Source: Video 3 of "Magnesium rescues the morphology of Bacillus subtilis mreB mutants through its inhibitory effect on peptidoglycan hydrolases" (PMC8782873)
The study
The authors study the rod-shaped bacterium Bacillus subtilis lacking mreB, which encodes an actin-like protein of the cell wall elongation machinery. Earlier work had linked the shape and viability of such mutants to the magnesium level in the medium. The authors examine the cell surface, peptidoglycan composition, and peptidoglycan synthesis and degradation, with and without added magnesium.

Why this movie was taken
To look at the mutant with a different divalent cation, calcium, in place of added magnesium. ΔmreB cells grow at 37 °C in LB medium supplemented with 25 mM CaCl2 in a microfluidics device (CellASIC ONIX). It is a single phase contrast panel with no fluorescent marker. Images were taken every 20 s; the file may contain repeated frames. Total duration and scale are not stated, and the paper does not identify the square objects in the field.

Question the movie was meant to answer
What do the shape and integrity of ΔmreB cells look like over time as they grow in calcium-supplemented medium?

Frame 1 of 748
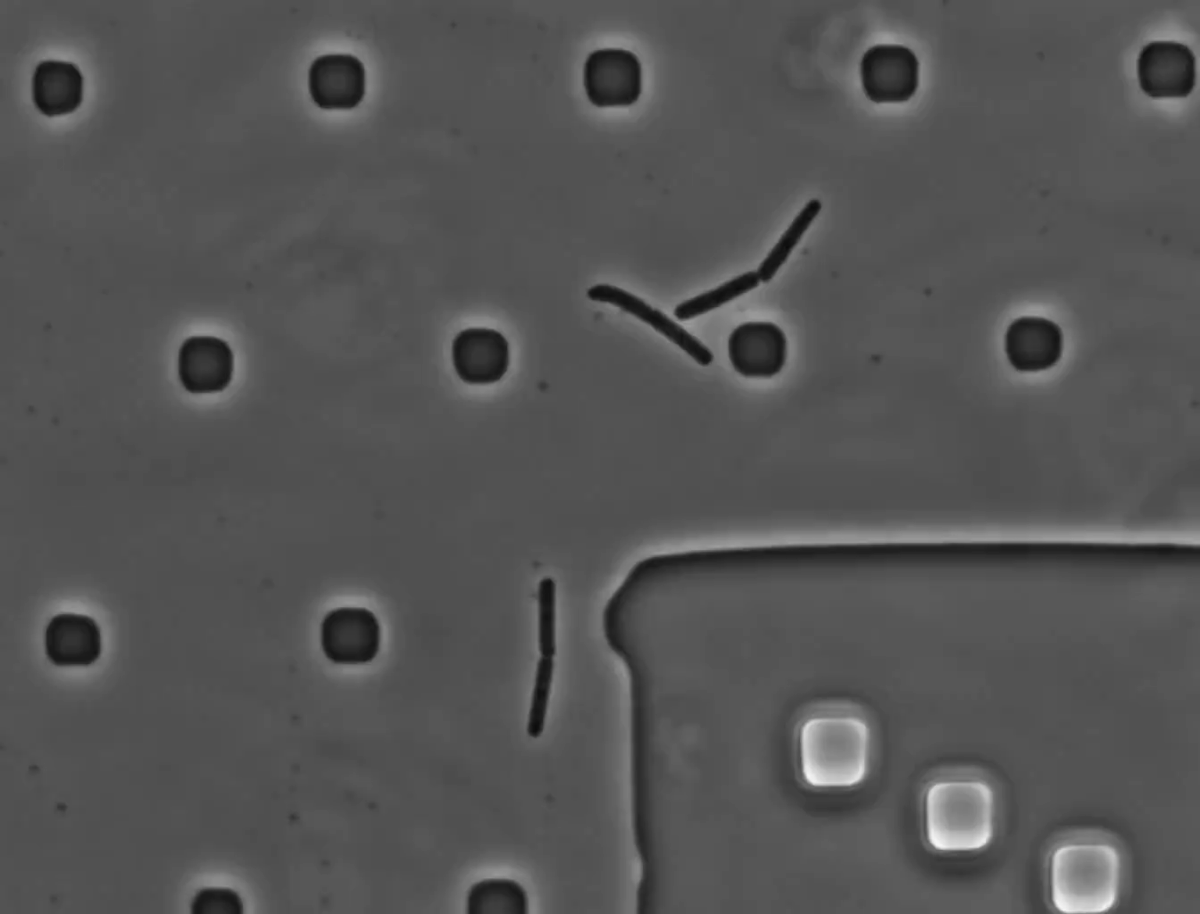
These *Bacillus subtilis* cells hold their rod shape with a thick peptidoglycan wall that resists turgor. To elongate, a rod must insert new glycan strands along its sidewall while hydrolases, chiefly LytE and CwlO in this species, cut old bonds so the wall can stretch. In wild-type cells, short filaments of MreB and its paralogues Mbl and MreBH move around the circumference with the synthesis enzymes, and help coordinate synthesis with cutting. These cells lack MreB, though the paralogues are presumably still present. In earlier work, such mutants widened, bulged and lysed when magnesium was scarce, and extra magnesium restored near-normal rods. This experiment asks whether calcium, another divalent cation that can bind the anionic wall polymers, can do the same.

At the start the mutants are still intact rods. All are evenly phase-dark, so their envelopes are holding in dense cytoplasm, and their widths are nearly uniform, with no obvious bulges. Two pairs are joined end to end with a kink at the junction, as expected of sisters that have septated but not fully separated. The longest rod curves gently and has a faint mid-length irregularity, possibly a division site. Their good shape probably reflects earlier growth conditions, perhaps with magnesium, so it does not yet show what calcium does.

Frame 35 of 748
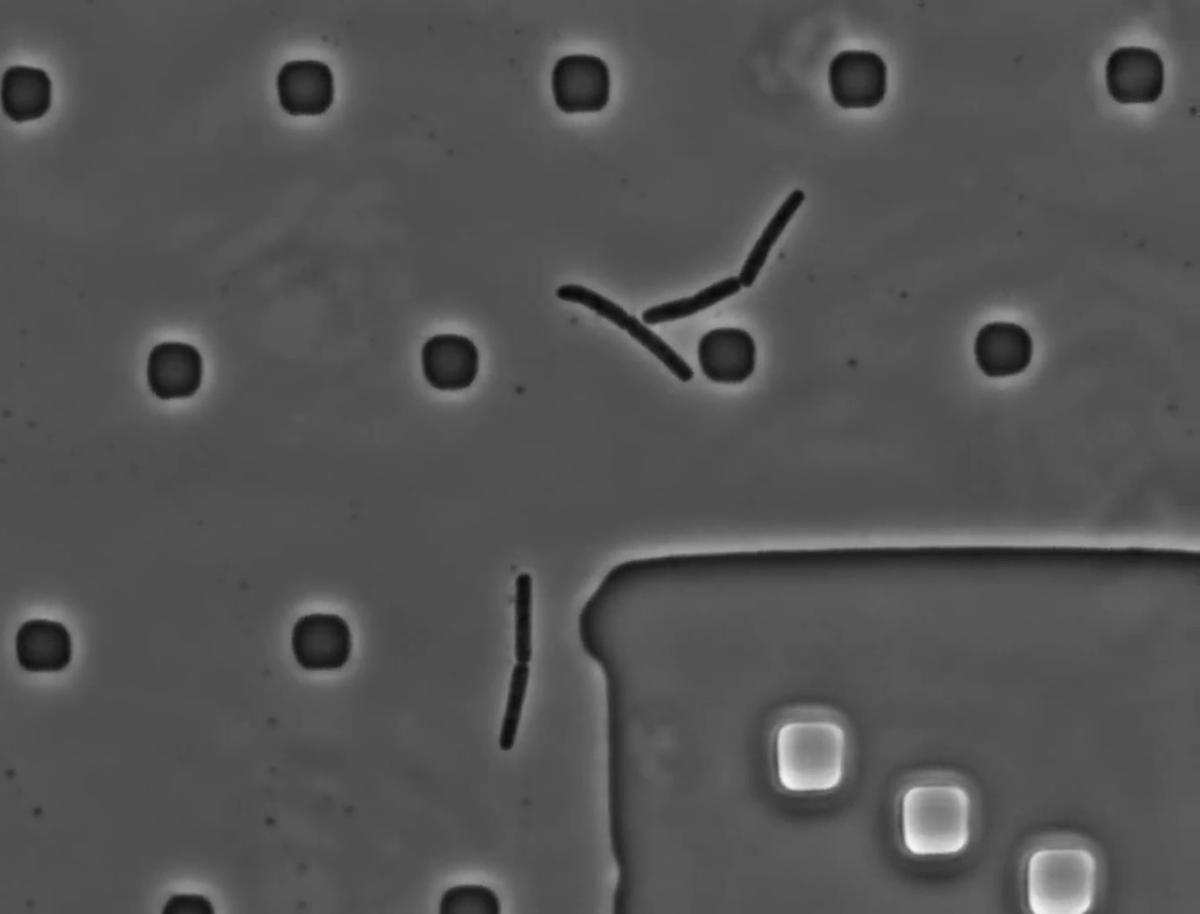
The mutants are growing by elongation, so their sidewalls are still taking up new peptidoglycan in calcium medium without MreB. Every rod has lengthened by roughly an eighth, at a similar gradual pace, with no clear widening. Mbl and MreBH probably still guide synthesis around the cylinder, while hydrolases open the older wall. Growth cannot be converted into a doubling time because some frames may be repeats.

The long curved rod now has a sharper notch and slight bend near its middle, next to the neighbouring cell's pole. This strengthens the earlier suggestion of a division site, although local wall unevenness could look similar. One cell of the adjacent pair also shows a faint mid-length irregularity, perhaps an early septum. Both sister pairs remain joined at their kinked junctions, so their separation is incomplete.

All cells stay phase-dark, showing that their envelopes are intact. With so little new wall made, much of this shape may still be inherited, so calcium's effect is not yet tested.

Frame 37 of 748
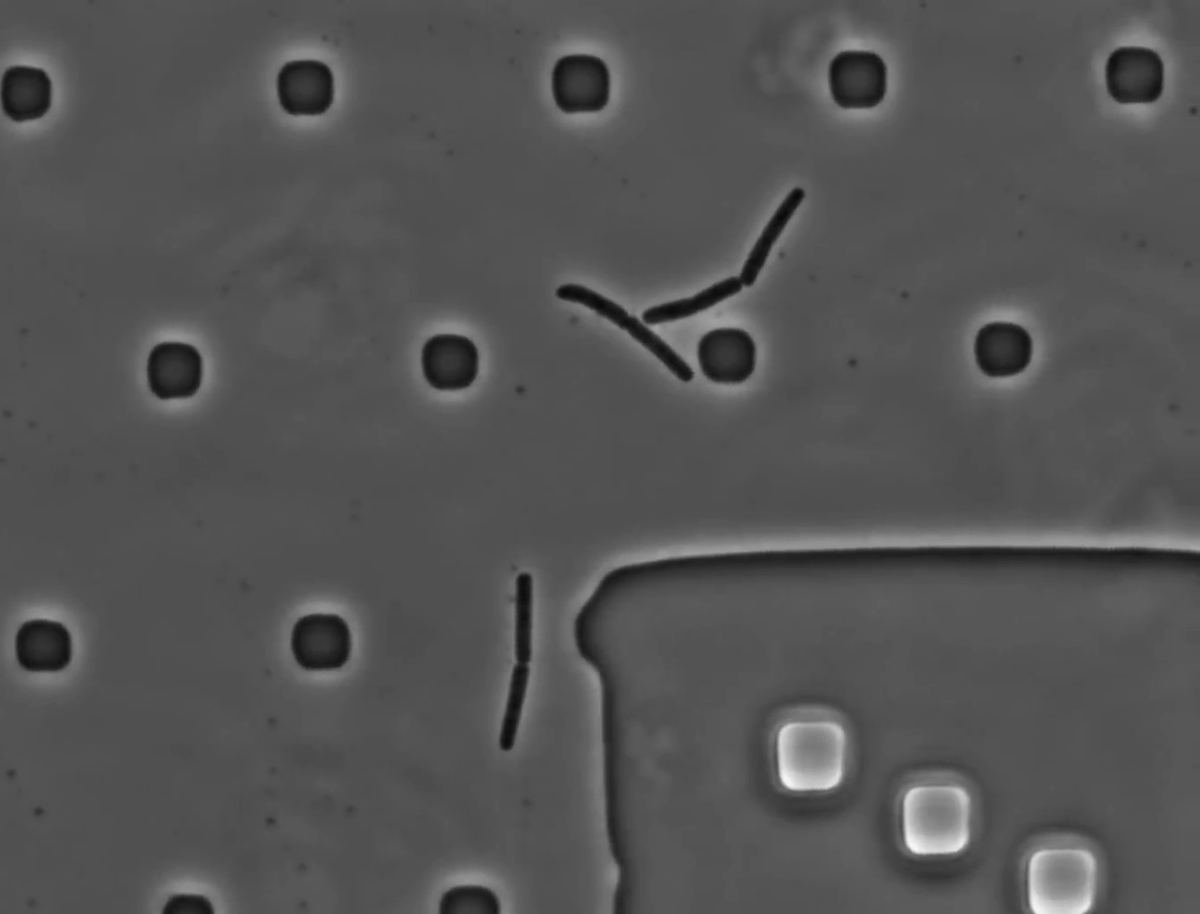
The mutants show no measurable change over these two frames. Every rod keeps its length, width and position, as expected if the cells elongate by slow, distributed insertion of wall material: at the gradual pace seen earlier, at most 40 s of growth would add too little length to resolve. Both sister pairs remain joined at their kinked junctions, and the notch in the long curved rod has not visibly deepened, so it is still only a probable division site. All cells stay phase-dark, so none has lysed.

The only clear movement is non-cellular. A boundary in the chamber, probably the edge of a moulded feature because it encloses a row of squares, creeps toward the lower sister pair by about a third of a cell width while the nearby pillars stay put. These two cells have not moved or changed shape, but if the boundary reached them it could alter their medium or press on them, and any later change in this pair could not then be credited to calcium alone.

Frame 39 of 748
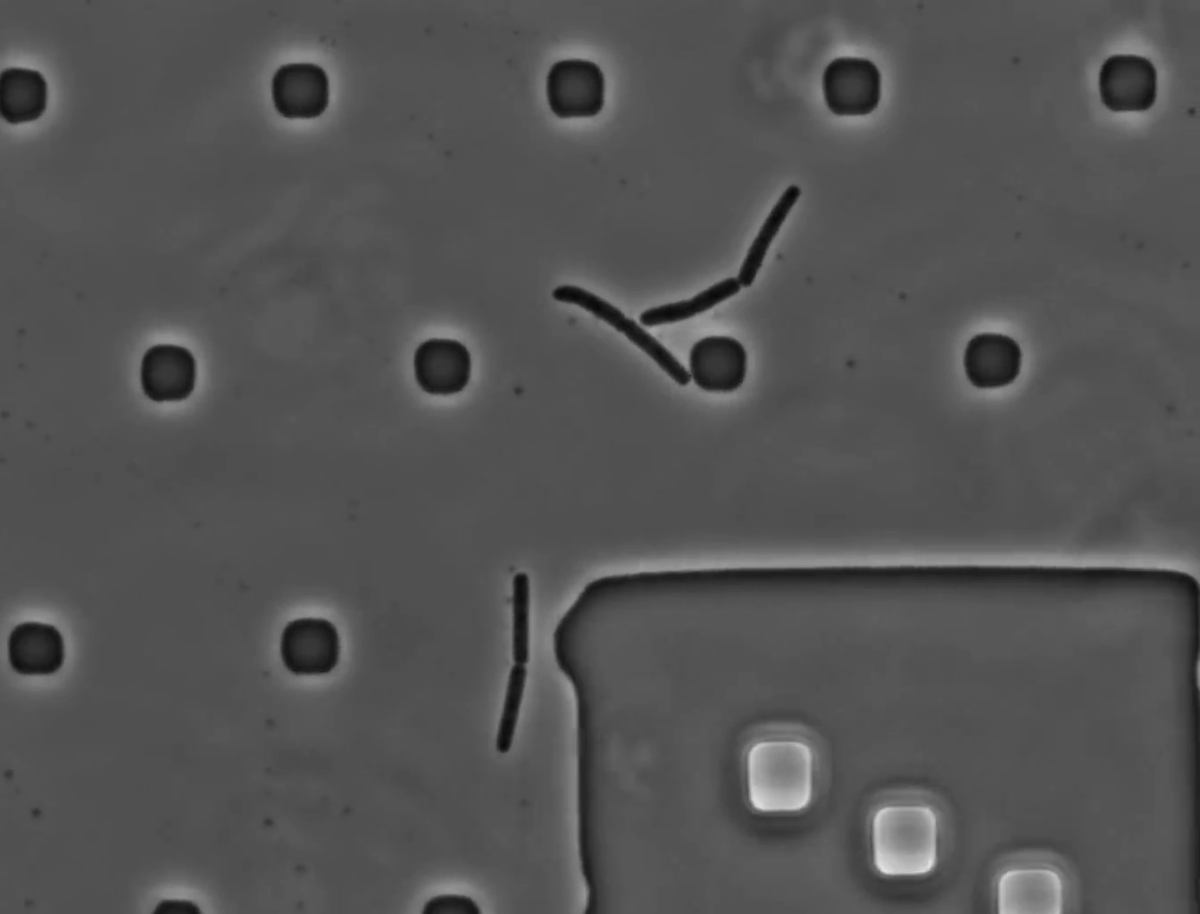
The mutants show no resolvable growth or shape change over this interval. Every rod stays narrow and phase-dark, so each envelope still contains its cytoplasm under turgor, and both sister pairs remain joined. The outermost rod of the upper pair tilts slightly about its junction, consistent with a flexible, incompletely separated septal connection, although flow or a shift of the chamber could also turn it.

The chamber is probably deforming or settling over the cells. The boundary and the pillars shift together by more than half a cell width, and the squares inside the boundary jump several times farther in roughly the same direction, while the cells and the specks near them barely move. One pole of the long curved rod now lies against a neighbouring pillar, and the boundary is nearer the lower pair. Neither contact nor proximity has visibly bent a cell, but later bending here could be mechanical rather than a wall defect in calcium.

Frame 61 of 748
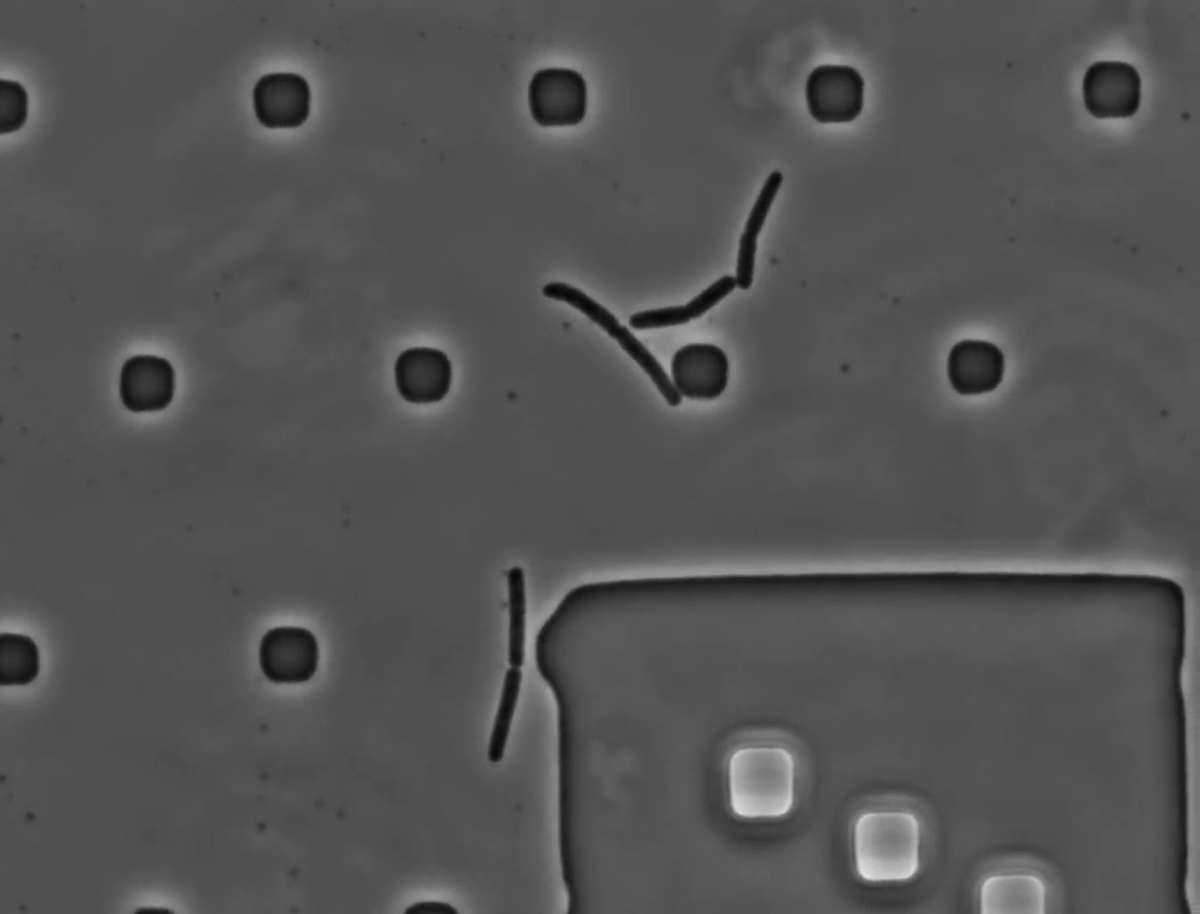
The upper sister cells are probably dividing again while they elongate. Both rods now bend sharply near mid-length, the inner one first and the outer one most clearly by the end, turning the pair into a zigzag of four segments. This strengthens the septum suggested earlier in this pair: a new crosswall would make two stiff compartments that can pivot once the outer wall begins to split. Neither bend touches a pillar, although uneven sidewall growth remains possible. The long rod's mid-length notch also persists.

The cells have lengthened by roughly 8–10% without obvious widening, so sidewall synthesis and hydrolysis still appear balanced. All remain phase-dark and intact. The lower pair grows too, with no clear new septa.

The pillars and, even further, the boundary slide past the cells and the specks near them, so the moving chamber part includes all the pillars, and the cells are probably held on the opposite surface. The lower pair remains straight despite the closer boundary.

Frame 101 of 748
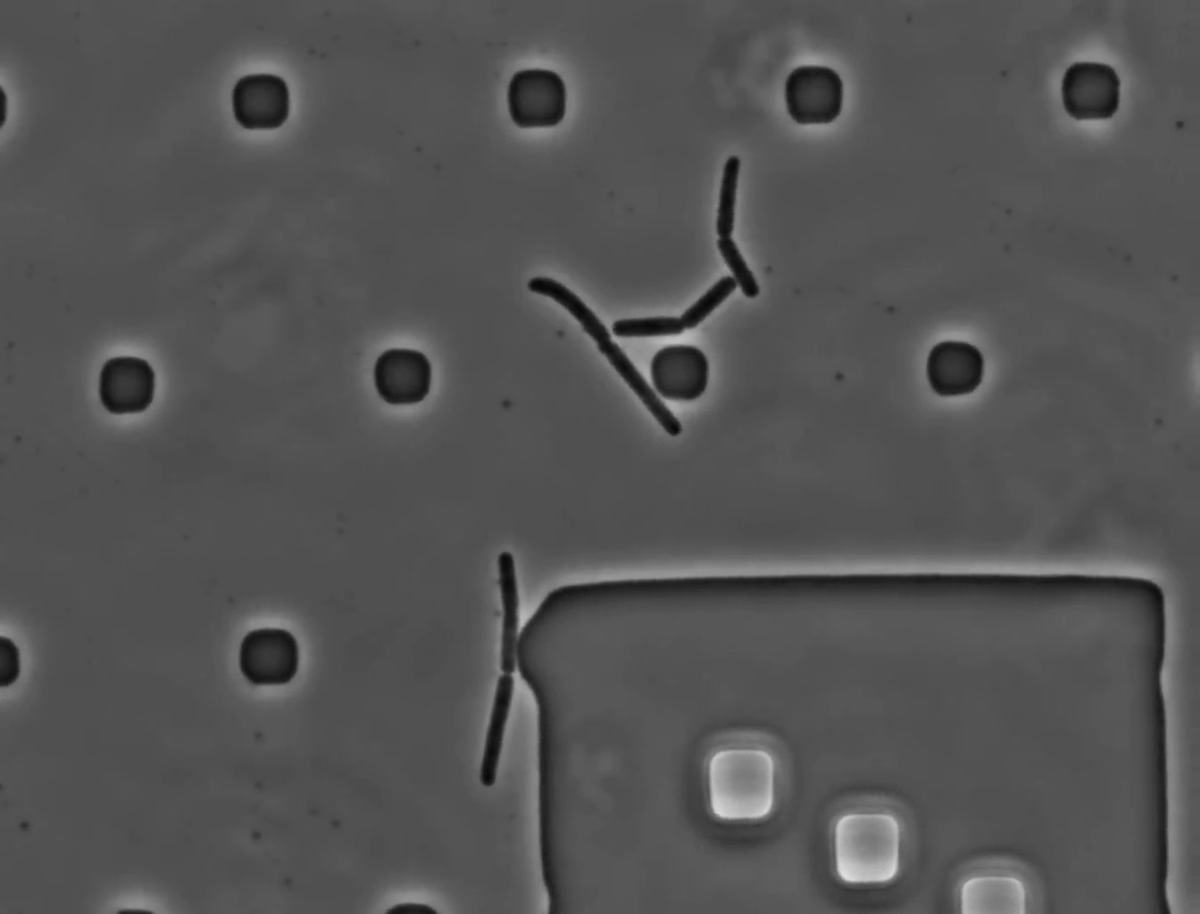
The outer cell of the upper pair has almost certainly finished a septum and its two daughters are coming apart. Its mid-length bend swings abruptly into a sharp reversed V, then changes slowly, and a pale gap appears at the hinge. Sudden pivoting fits hydrolases cutting the last shared wall unevenly around the septum, so the daughters hinge on what remains. The inner cell's bend persists too, supporting division there. At the original junction, the two poles now lie side by side, perhaps touching rather than joined.

All cells lengthen by roughly 20% at nearly constant width, bringing total elongation to nearly half since the start. A substantial share of the sidewall must therefore be new, making the rod shape and intact, phase-dark cytoplasm better evidence for balanced wall growth in calcium, though less than one mass doubling has passed.

In the lower pair, the rod nearest the chamber boundary now bends slightly near mid-length. This could be a nascent septum or pressure from the boundary, which now nearly touches it.

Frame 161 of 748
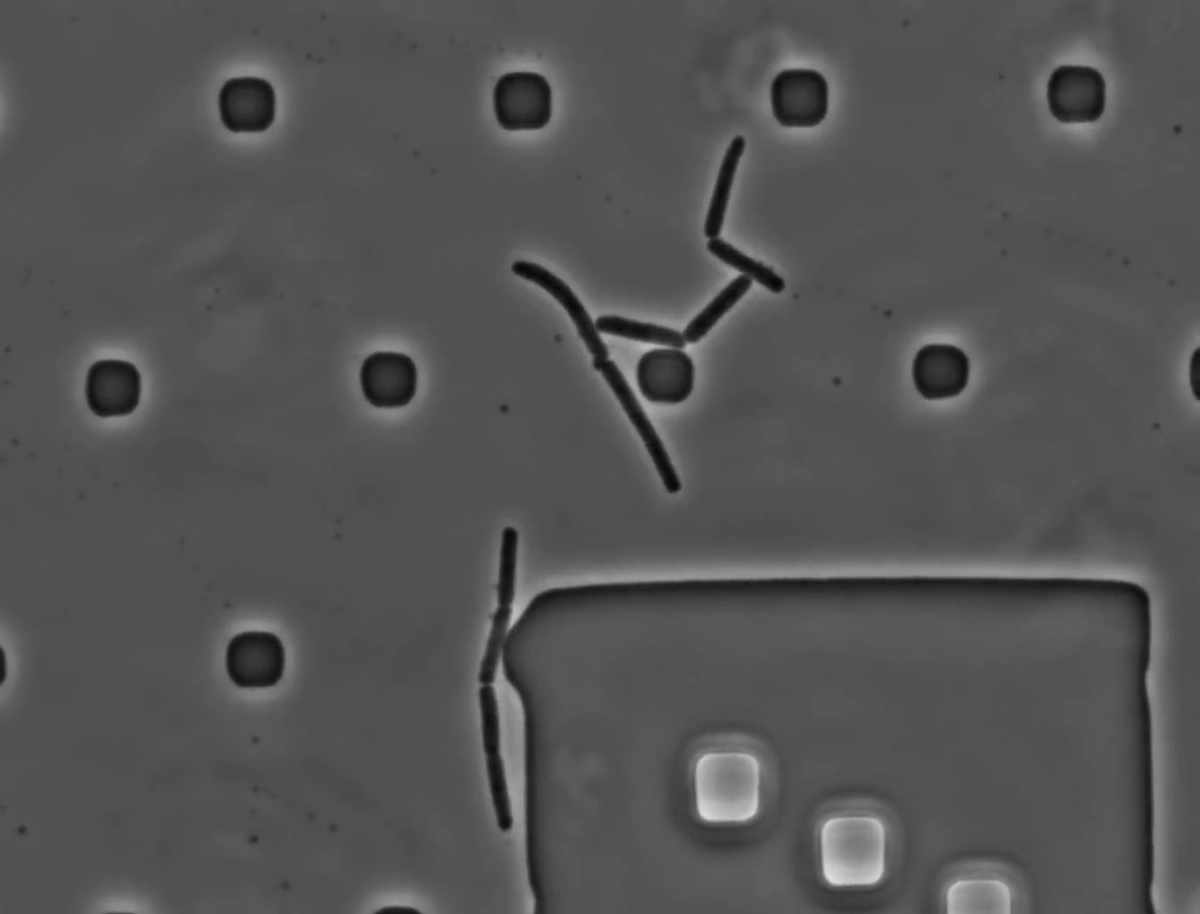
The mutants keep elongating as rods and are dividing near mid-length. Every cell lengthens by about 30% with no visible widening, so the group has nearly doubled its length since the start and much of the sidewall should now be new. Its even width suggests that synthesis and hydrolysis stay balanced in calcium without MreB, probably with help from Mbl and MreBH, though there is no untreated control in this movie.

The long rod's notch becomes an offset step late in the interval, strongly supporting a septum whose outer wall is starting to split. A small rounded body, nearly as wide as the rod, now sits in this joint between the two daughters. It could be a tiny compartment cut off by a second septum beside the first, or debris caught in the cleft. In the upper chain, the V-shaped hinge sharpens, and one original sister's pole now lies farther along the other's flank, supporting complete separation there.

The lower pair bows around the chamber boundary, which presses on the inner half of the upper rod. The upper rod bends most at mid-length and the lower more gently, fitting flexible septa under load rather than weakened sidewalls. All cells remain phase-dark and intact.

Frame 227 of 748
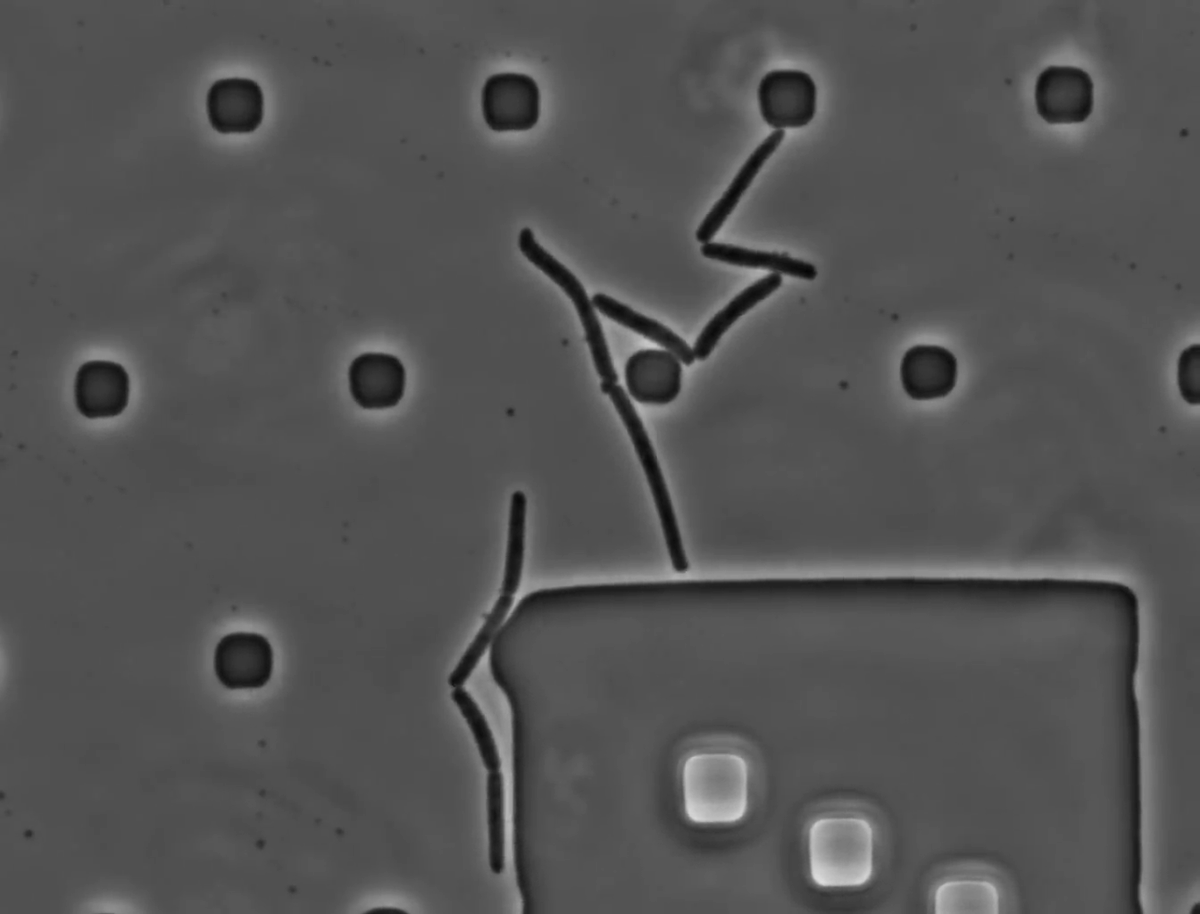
The mutants are still growing as rods, and most of their wall should now have been made in calcium medium. Every cell or chain lengthens by about a third with no evident widening, bringing total growth to roughly 2.5 times the starting length. The fractional rate per frame matches the previous interval, so the cells are probably sustaining near-exponential elongation.

The lower pair is now a zigzag of four mostly straight segments. Its lower rod has gained a clear mid-length kink and its upper rod a sharper one, strengthening the case for septa in both. The chamber bulge still presses on the upper rod's inner half, and now also close to its mid-length hinge.

In the upper chain, the V-shaped hinge folds tighter as its daughters lengthen and the outermost pole reaches a pillar. One daughter farther in bows smoothly, probably from pushing against its neighbours, though uneven wall growth could contribute. The long rod's upper half becomes S-shaped near its pole, with the same ambiguity. No cell bulges or lyses.

